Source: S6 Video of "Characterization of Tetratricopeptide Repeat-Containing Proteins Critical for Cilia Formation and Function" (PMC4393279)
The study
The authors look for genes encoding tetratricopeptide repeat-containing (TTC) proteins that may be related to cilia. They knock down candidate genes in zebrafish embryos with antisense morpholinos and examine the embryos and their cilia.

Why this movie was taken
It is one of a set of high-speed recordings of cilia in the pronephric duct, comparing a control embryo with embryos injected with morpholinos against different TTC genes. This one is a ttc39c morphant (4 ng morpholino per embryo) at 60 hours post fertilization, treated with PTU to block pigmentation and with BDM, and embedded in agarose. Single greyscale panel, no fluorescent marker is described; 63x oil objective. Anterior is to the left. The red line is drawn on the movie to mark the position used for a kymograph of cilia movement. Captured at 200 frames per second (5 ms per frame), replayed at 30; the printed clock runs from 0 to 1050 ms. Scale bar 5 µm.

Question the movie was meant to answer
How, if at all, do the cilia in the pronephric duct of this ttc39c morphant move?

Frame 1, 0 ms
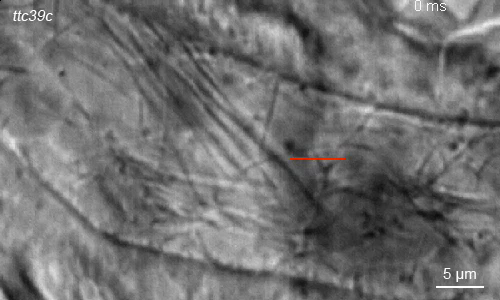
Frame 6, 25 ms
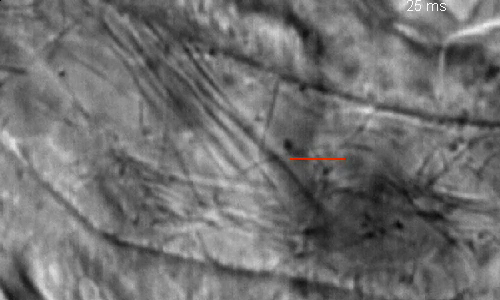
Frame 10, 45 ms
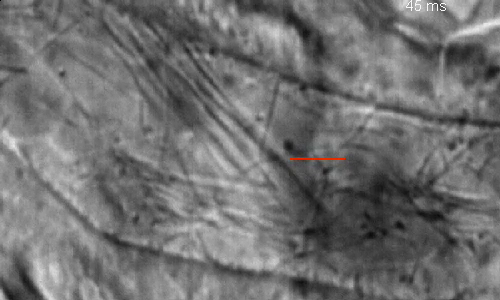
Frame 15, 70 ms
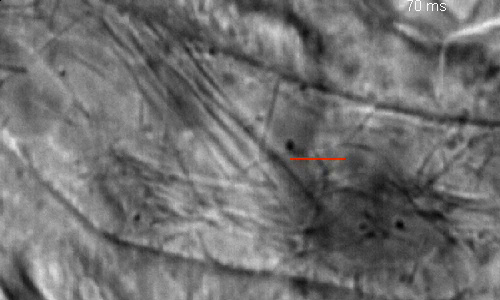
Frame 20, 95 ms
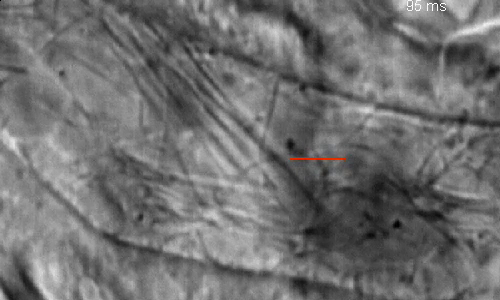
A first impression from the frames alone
One cilium beats at about 31 Hz beside a tuft that stays still for over a second. Seen: following every 5 ms frame, the thin cilium bends repeatedly (about 0.8 µm, roughly thirty cycles) while the tuft keeps its curvature and spacing. Known: such a beat needs working dyneins and ATP, so a whole-embryo loss of energy or a BDM block cannot explain the still tuft. Inference: the defect differs between cells or cell types (mosaic knockdown, single versus multiciliated cells), or the still filaments are a different structure. The red line crosses neither the beating cilium nor its path, so a kymograph from that line alone would score the duct as lacking a regular beat.

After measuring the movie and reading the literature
One cilium beats beside a still tuft
In one zebrafish embryo injected to block the gene ttc39c, one kidney-duct cilium beats about 31 times a second while a nearby bundle of filaments shows no detectable beat, a mix of beating and paralysed cilia that the paper already reports and plots.

What cannot be tested comes first. Nothing labels the filaments, so the tuft is not proven to be cilia; nothing marks cells or dose, so the cause is open; and there is one ttc39c movie, with one regular beater.

Cilia in the normal kidney duct beat fast, 35-38 Hz in the control movie. In this morphant the first reader's contrast holds. At the anterior end one thin cilium beats for the whole second: 30.6 Hz at each of six heights, 30-32 cycles, a sweep of 0.83-0.94 um. Two earlier tracking attempts failed at several heights.

The oblique tuft shows no such beat at 0 of 20 stripe crossings, nor does the lower fan at 0 of 13. Injected beats of 0.08 um peak-to-peak were found at all 33 crossings, smaller ones often missed. As a block the tuft only shares a 10.4 Hz jitter with walls and frame; its 31 Hz amplitude, 0.0014 um at most, is somewhat above the wall's but below detection. So a beat more than a tenth of the beater's size is excluded, and vibration does not explain the beater.

The field is not simply on or off. A diagonal filament makes slow excursions, and a thin filament under the red line twitches irregularly. The red line misses the beater but crosses something that moves.

That one cilium beats, and that controls had the same BDM, argues against energy loss or BDM as the sole cause of the still tuft. Mosaic knockdown and cell type are guesses. In pih1d2 and ktu mutants only about 40% and 15% of Kupffer's vesicle cilia rotate, so a mix needs no mosaic dose.

A similar picture appears in 1 of 5 other movies: the ttc36 morphant beats at 25.6 Hz at its left edge, while six crossings of two filaments elsewhere stay below threshold, one of them narrowly. Still filaments were not counted in the other four.

The paper reports this already. It says cilia are no longer synchronized and many are paralysed, citing this movie. Fig 4F plots 40 ttc39c cilia from 4 embryos, from 0 to about 42 Hz, though without saying which embryo each came from. Frequencies were counted frame by frame, so the red-line trace of Fig 4E did not decide the scoring. S1 Fig shows only body shape. Patchy loss is also described in bbs1 and nphp7.2 morphants.

The observation is confirmed for this embryo; the cause is untested; the result is not new. A ciliated-cell marker with a labelled morpholino, and a stable mutant, would test the cause.

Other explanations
1. Still tuft is not free motile cilia (folds, fibres, or cilia stuck together). 15-20%. For: unlabelled; streaks run obliquely for up to about 200-300 px (20-30 um), long for single cilia (inference). Against: parallel tapering filaments in the lumen, and the paper reports many paralysed cilia citing this movie. Untested.
2. Single versus multiciliated cells: a version of the main reading, about 15%. For: the beater looks single, the tuft a bundle. Against: the twitching filament at the red line also looks single and does not beat regularly. Untested.
3. Tissue vibration or blood-flow motion. Below 1%: no 31 Hz peak in walls, tuft or whole frame (the block test is the sensitive one).
4. Whole-embryo energy loss or BDM as sole cause. Below 3%: one cilium beats about 31 times; control beats in the same drug.
5. Beater flicked passively by a neighbour out of frame. About 3%: motion is regular and about 0.9 um at each of six heights, but its base is not visible.

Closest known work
PMC4393279 (opened): nearest. Same movie, same phenomenon in text and Fig 4F; only pointing at this one cilium and its tuft is added.
PMC3771994 (opened): bbs1 and nphp7.2 morphants; most pronephric cilia greatly reduced or abnormal, nasal-pit cilia keep motility 'only in focal areas'. Same: patchy loss in morphants. Differs: other genes, no frequency map.
PMC6008050 (opened): in pih1d2 and ktu mutants only about 40% and 15% of Kupffer's vesicle cilia rotate; kymographs classed rotating, irregular, immotile. Same: mixed motility in one organ. Differs: stable mutants, other organ and genes; shows that a mix needs no mosaic knockdown.
PMC6586612 (opened): calaxin mutants with regular and irregular Kupffer's vesicle cilia.
PMC8393663 (opened): normal zebrafish organs with motile and immotile cilia (left-right organizer, olfactory pit).
PMC3641089 (opened): dyx1c1 morphant pronephric cilia lack dynein arms; no such mix in passages read.
PMC2453220: not in the open collection.

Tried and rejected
Vibration as the source of 31 Hz (rejected). A hidden tuft beat (rejected above 0.01 um amplitude if the tuft moves as a block; above 0.04 um for single filaments). Simple dark-minimum tracking and heavy-penalty tracking failed at several heights; replaced by background-subtracted tracking that agrees at six heights. First S5 stripe test was insensitive (0 of 3 injected shifts found), a rerun crashed, and a third version worked. 'Red line crosses nothing that moves' rejected. 'Red-line kymograph biased the scoring' rejected by Methods and Fig 4F. The 10.4 Hz peak in tuft and walls rejected as ciliary beating: it is whole-frame jitter.

